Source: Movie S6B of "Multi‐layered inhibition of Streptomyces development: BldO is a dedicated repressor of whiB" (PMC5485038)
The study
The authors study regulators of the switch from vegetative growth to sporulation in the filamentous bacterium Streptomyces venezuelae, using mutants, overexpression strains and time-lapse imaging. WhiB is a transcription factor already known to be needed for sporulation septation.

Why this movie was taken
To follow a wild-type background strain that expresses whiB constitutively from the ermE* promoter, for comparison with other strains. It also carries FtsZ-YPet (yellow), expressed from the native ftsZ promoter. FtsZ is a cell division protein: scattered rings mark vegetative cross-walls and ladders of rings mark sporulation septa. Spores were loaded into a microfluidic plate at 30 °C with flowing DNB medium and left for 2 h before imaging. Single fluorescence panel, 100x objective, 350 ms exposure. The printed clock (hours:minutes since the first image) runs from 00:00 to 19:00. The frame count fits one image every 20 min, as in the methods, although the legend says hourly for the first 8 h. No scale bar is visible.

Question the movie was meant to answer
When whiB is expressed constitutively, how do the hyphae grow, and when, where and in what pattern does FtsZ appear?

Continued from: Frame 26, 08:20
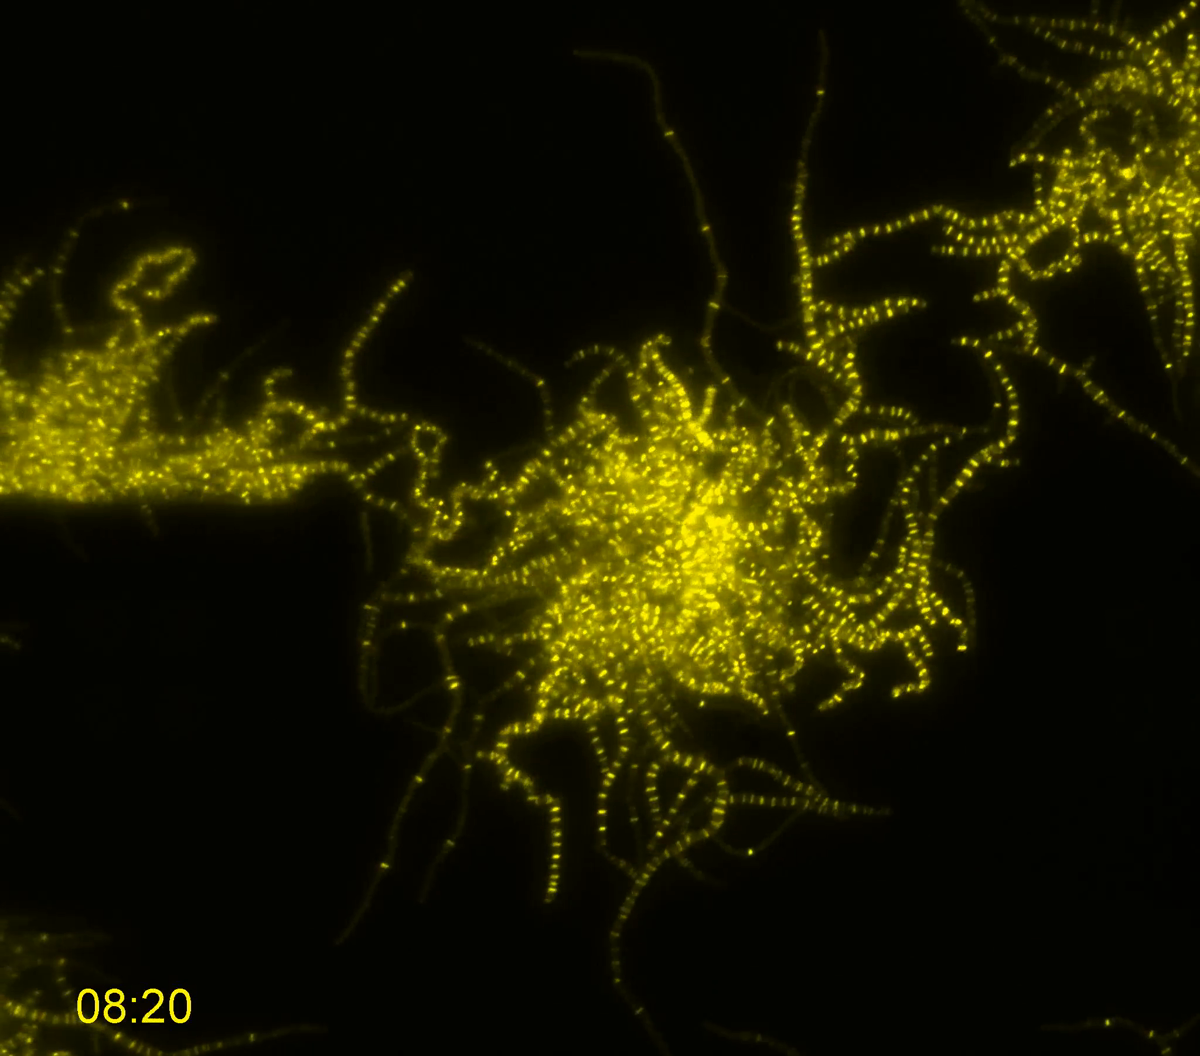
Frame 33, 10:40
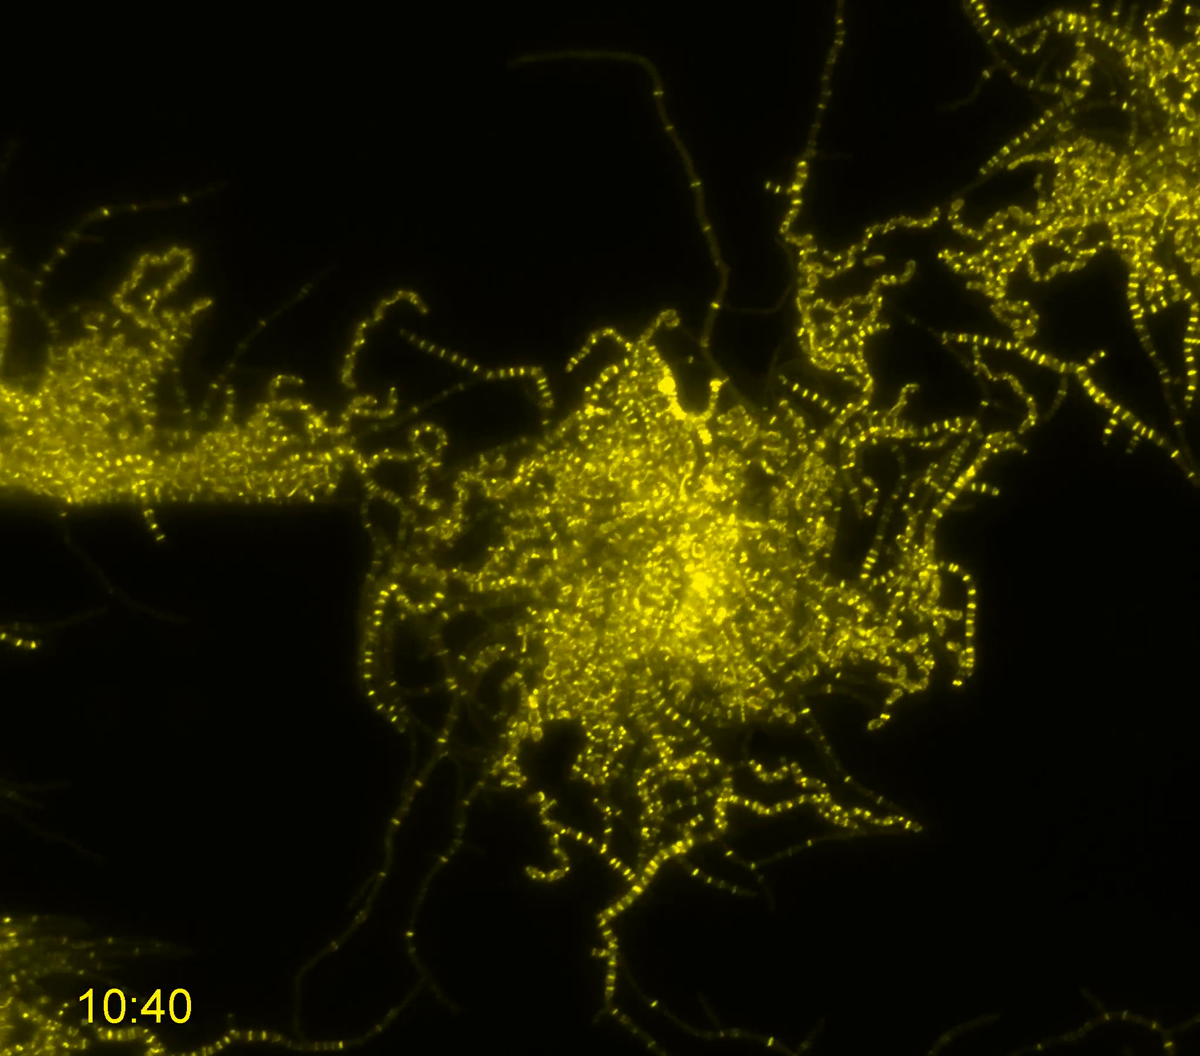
The first-laddered hyphae are completing septation, while younger ones repeat the programme. In the colony interior, left arm and lower right flank, crisp FtsZ bars give way from about 09:20 to small spots, arcs and diffuse signal in contorted filaments. This fits rings constricting and then releasing FtsZ into the new compartments, though out-of-focus light and tilted rings in the crowded mat contribute. The transmitted-light version confirms the outcome: by 09:40 to 10:40 these regions are chains and packs of oval, spore-sized bodies, although their release and viability are not shown.

The straight lower-left laddered branch begins curling by about 09:00 and is hooked by 09:20, so folding again follows laddering, supporting septal maturation as its cause.

Faint branches on the left side and right flank acquire bright ladders by about 10:00. The lower hypha's ladder also strengthens, and short banded side branches appear along it and the right-hand hypha, so laddering does not abolish nearby outgrowth.

The sparse upper hypha has still not laddered and extends only slowly, so constitutive *whiB* remains insufficient there. One hypha at the colony's upper edge loses its banding and becomes almost continuously FtsZ-bright while staying unbeaded, possibly a failed division.

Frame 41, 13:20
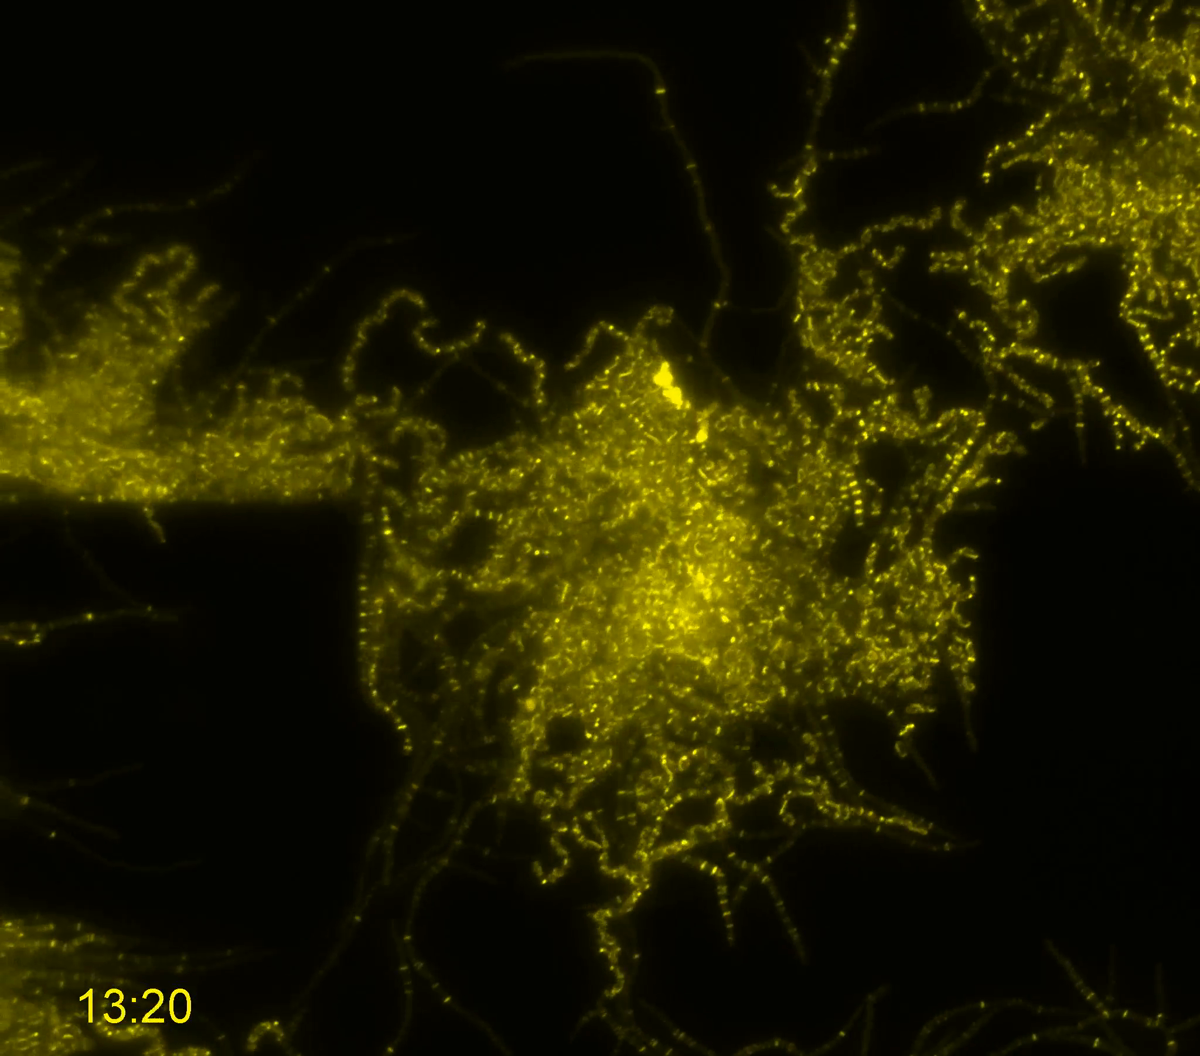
The mycelium is leaving its main wave of ring assembly and entering septal completion. In the first-converted hyphae, the loss of ordered FtsZ bars that was already under way at 10:40 spreads: by 12:20 the interior holds mostly arcs, small spots and diffuse signal, as expected if rings constrict and release FtsZ into new compartments. Bleaching may lower overall brightness, but it would not erase band order while late ladders inside the right flank stay crisp.

Later ladders repeat the sequence. The straight laddered hypha above the left arm holds its bars through 12:20, and they blur at 12:40. By 13:00 it has snapped into two folded pieces with a gap between them, which the transmitted-light version shows as two chains of short compartments, so here FtsZ leaves the rings just before the chain gives way. The lower hypha becomes a zigzag as its bars break up.

Thin, FtsZ-poor hyphae nonetheless grow out from the lower edge and right flank, probably from unconverted branches; spore germination is not shown. The sparse upper hypha has stopped extending and dims without laddering. One arm of the FtsZ-bright hypha fades between 12:20 and 13:00 and is gone from the FtsZ signal by 13:20, although transmitted light still shows its outline then, as if its contents had leaked by lysis.

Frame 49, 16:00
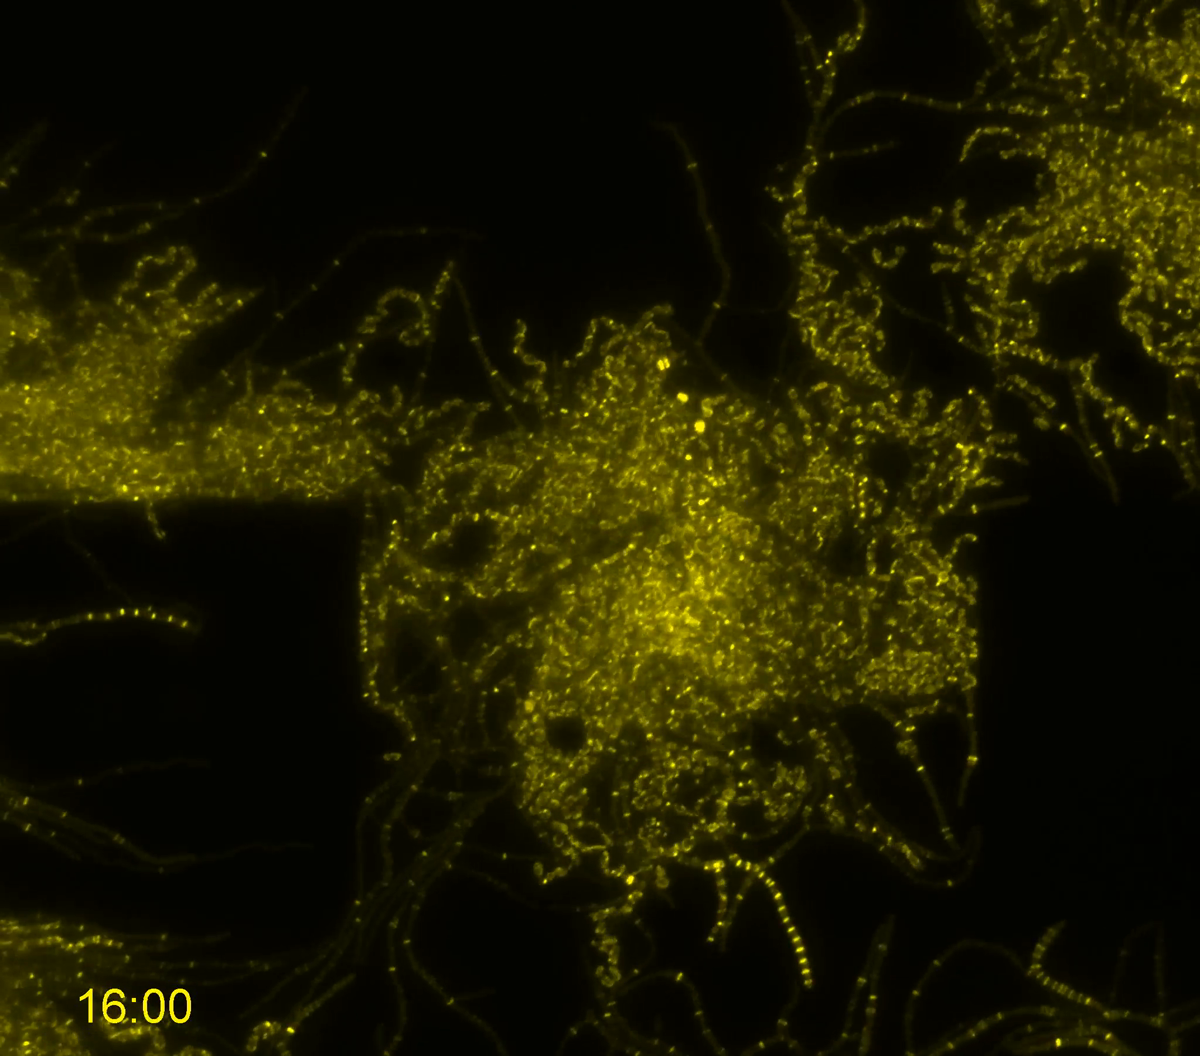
Septal completion now dominates the older mycelium, while late hyphae start the same programme and unconverted ones keep growing. The right-flank ladder that was still crisp at 13:20 breaks into dim, irregular spots by 15:40, consistent with constriction and FtsZ release. The folded chain above the left arm curls tighter and its gap widens; the transmitted-light version resolves its pieces as chains of individual spore-sized bodies, so the break is a real separation.

A faintly banded branch at the lower edge builds a bright ladder by about 14:20 and nearly stops extending; a hypha left of the colony ladders near its tip later. Meanwhile, thin, sparsely banded hyphae lengthen and multiply, especially at the lower left, so constitutive *whiB* still leaves vegetative growth possible.

The sparse upper hypha abruptly loses its distal segment between 14:40 and 15:00, after a bright band near the loss smears along the hypha at 14:40, while the rest survives. Transmitted light shows the segment gone completely, with no empty wall left, so it probably broke off and was carried away; the survival of the rest suggests that a cross-wall sealed it. The FtsZ-bright hypha shrinks stepwise to a few bright spots, favouring death over productive division.

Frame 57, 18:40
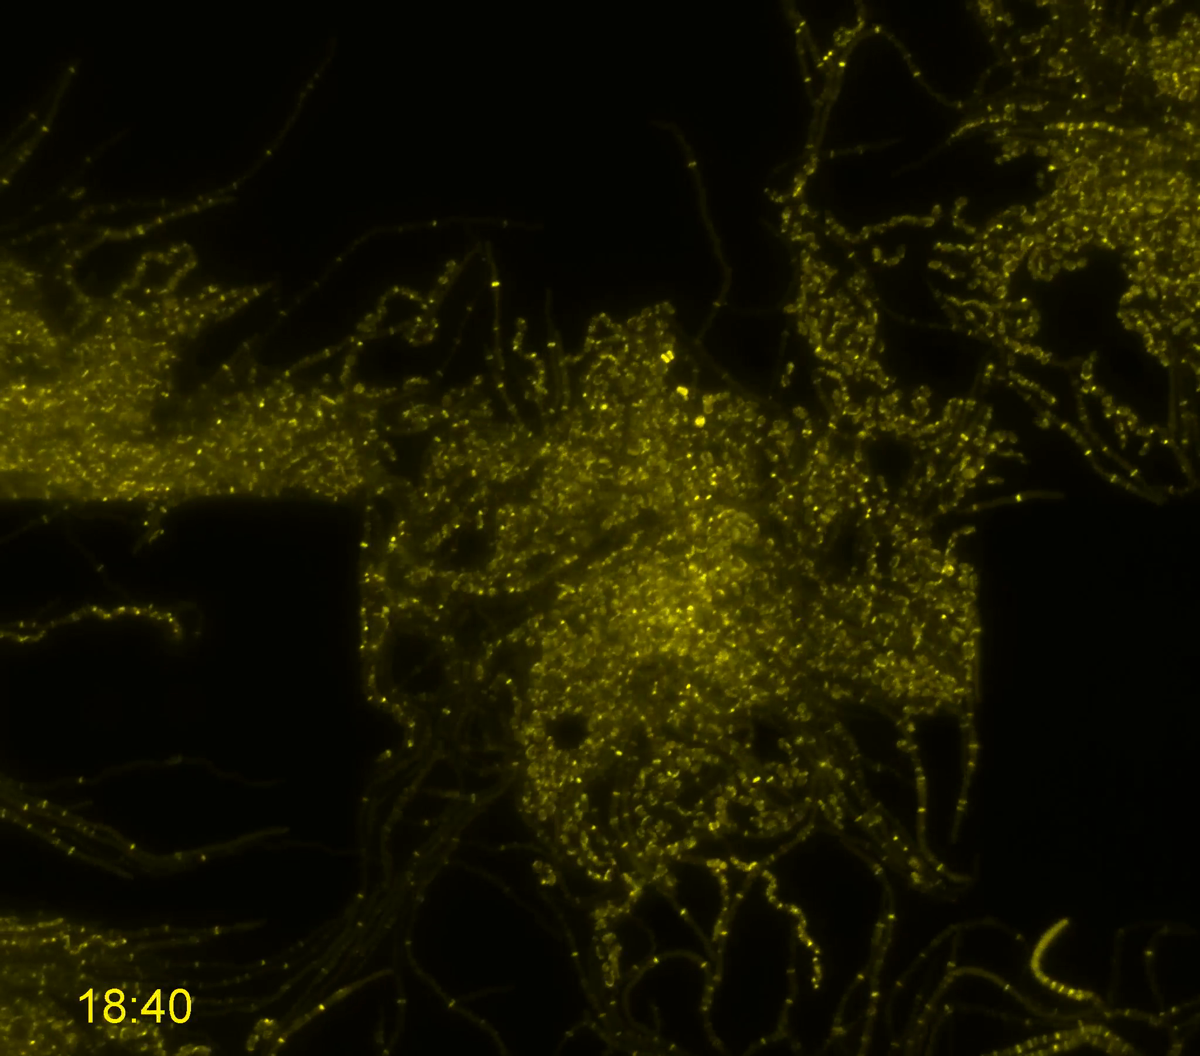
Most of the older mycelium has probably finished dividing, and its FtsZ is now dispersed. In the colony interior and right flank, the remaining arcs and short bars dim into small rounded outlines dotted with foci. These match the packed spore-sized bodies that the transmitted-light version shows here, although release is not seen and bleaching may add to the dimming.

The late ladder at the lower edge times the sequence in one hypha. Its bars, bright since about 14:20, hold through 16:40, when the tip first bends. They shrink to irregular spots at 17:00 to 17:20 as the hypha kinks, and it is a zigzag by 17:40. Rings there last about two and a half hours, and their loss and the folding come almost together. The ladder left of the colony likewise turns wavy.

Commitment continues, but not always with the same outcome. A curved hypha at the lower right carries a regular ladder from about 16:40 to 17:40; from 18:00 the bars in its outer half dissolve into an even, bright FtsZ signal while it stays smooth. FtsZ has left the rings there without any folding, so division may have stalled or failed. Meanwhile thin hyphae with sparse, cross-wall-like bands extend from the upper and lower edges and right flank. Their origin, unconverted branches or germinating spores, is unresolved, but despite constitutive *whiB*, vegetative growth persists beside sporulation.

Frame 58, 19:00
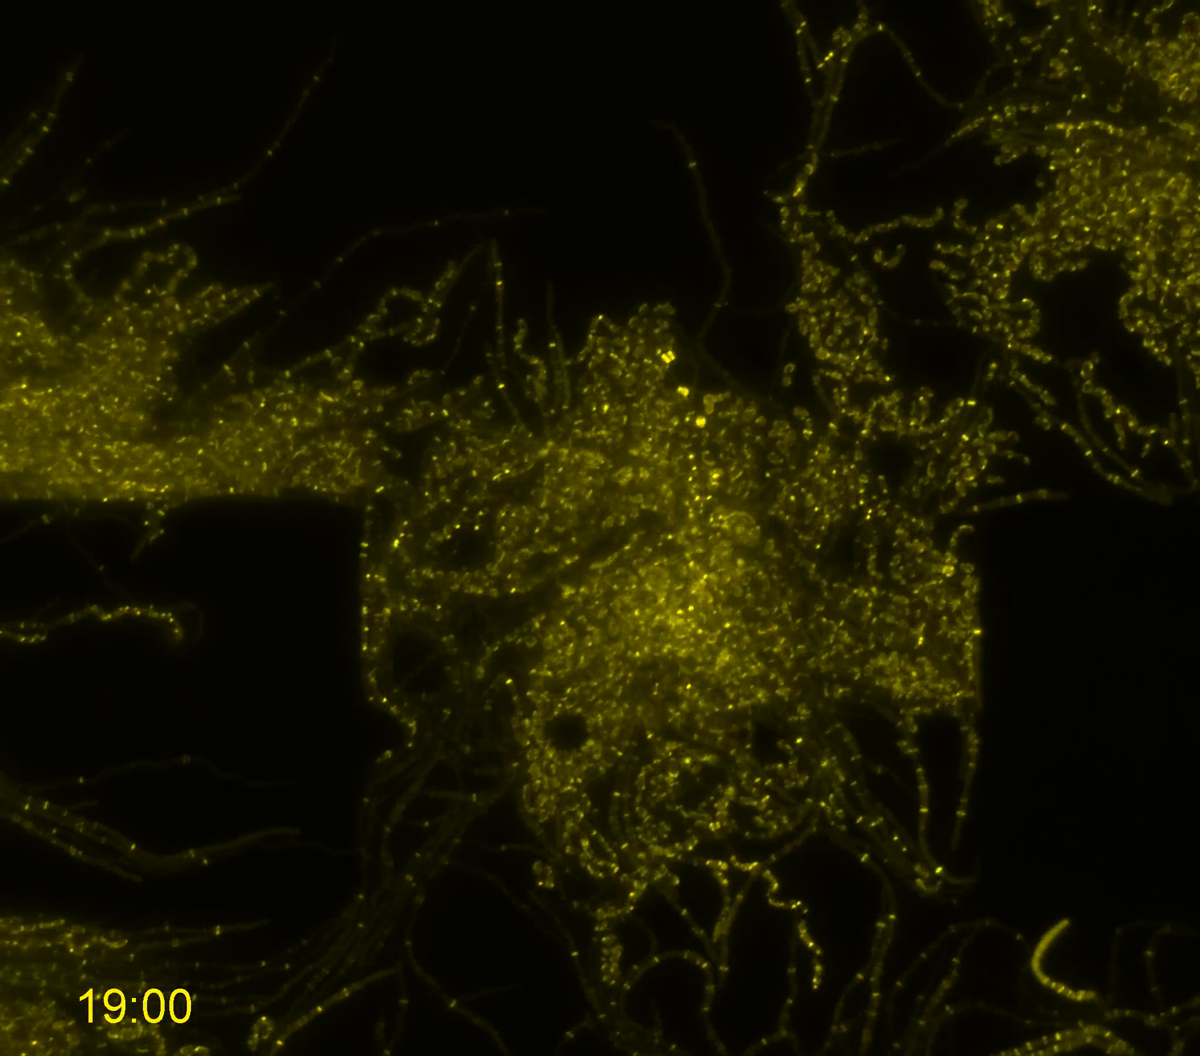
The system stays in its mixed end state: old hyphae are completing division while unconverted ones grow. In the late lower-edge ladder, already broken into spots, the kinks sharpen into step-like bends and a gap opens at one of them by 19:00, so a joint between compartments has given way; the transmitted-light version shows the break too. Chains in the lower interior also shift, so they are loosely held, though flow could move them and no single spore is seen to drift away.

The curved lower-right hypha keeps its smooth shape, but its FtsZ is now even and bright along most of its length, with bars left only toward its base. It is therefore past ring assembly, not at an earlier stage, and has not folded. Thin, sparsely banded hyphae at the left and upper edges advance only slightly.

Overall, with constitutive *whiB*, this strain first grew and branched with scattered rings, then laddered regionally from about 04:40, with later hyphae repeating the sequence. Early WhiB therefore neither prevented vegetative growth nor forced every hypha to sporulate. Compared with the parent strain's movie, laddering came about four hours sooner after germination and in many more hyphae, which supports an earlier onset.

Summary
*Streptomyces venezuelae* grows as a branching, multinucleoid filament. FtsZ builds scattered cross-walls during growth and ladders of rings when hyphae sporulate. WhiB, known to act with WhiA, supports the second programme; here it is supplied constitutively. At 00:00 clumps of just-germinating spores held faint FtsZ foci. Scattered bands formed behind the tips from about 01:20, and by 03:00 the hyphae had branched. From about 04:40 FtsZ brightened and ladders appeared, running through many hyphae by 05:20; extension slowed, especially in laddered regions. Younger branches converted from 06:20 to 10:00. The first laddered hyphae bent from about 07:20 and folded by 07:40 to 08:20, about two hours after laddering, and from 09:20 their bars became spots, arcs and diffuse signal, consistent with ring constriction and FtsZ release. One late ladder lasted about two and a half hours, losing its rings as it kinked; another dissolved into even FtsZ without folding. By 18:40 to 19:00 older mycelium showed small rounded outlines, while late ladders were still being resolved and thin, sparsely banded hyphae kept growing. The transmitted-light version shows chains of spore-sized bodies from about 08:20 and packs of them in the interior by 10:40. Their release and viability were not seen.

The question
The movie answers most of this. With constitutive *whiB*, hyphae first extended and branched for several hours with scattered FtsZ (00:00 to 03:20). Ladders then aligned from 04:40, clearly at 05:20, in older hyphae first and in younger branches later (07:20 to 10:00). The change was progressive, not synchronous across the mycelium, and some hyphae never laddered (upper hypha, 08:20 and 13:20). The companion movies help with cause. In the parent strain, ladders began about nine hours after germ tubes emerged, against about five here, and most hyphae in that field kept scattered rings. The constitutive *whiA* strain showed ladders only by about 12:00, after building a dense network. This supports WhiB advancing the switch, but each is a single field imaged at different intervals. Whether WhiB raised FtsZ here was not measured against the control; elsewhere WhiA and WhiB together activate *ftsZ* (PMC4850268).

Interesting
1. Laddering began within hours despite flowing medium, and sooner than in the parent strain, so starvation of the whole chamber is an unlikely trigger. Early WhiB may bypass a nutritional cue, but local depletion inside this dense, many-spored clump is possible. Confidence is moderate. Compare strains from single spores at several flow rates.

2. Some hyphae stayed sparsely banded beside laddered ones, and thin hyphae were still growing at 19:00. WhiB cannot promote sporulation without WhiA (PMC4850268), so WhiA activity may gate commitment; variable WhiB levels or suppressor mutations could too. The heterogeneity is certain; the cause is not. Combine tagged WhiB with a WhiA-WhiB target reporter, trace lineages and resequence escapees.

3. Folding repeatedly followed laddering, and transmitted light shows folded hyphae as beaded chains, some of which snapped apart within 20 min, so completed septa probably act as hinges and break points. Confidence is moderate to high; crowding and flow may contribute. Test mutants blocked in septal closure. In contrast, two hyphae lost their bands to continuous FtsZ, and one of them shrank to spots while its outline remained, suggesting failed division and, in that one, death; a viability dye could test this.

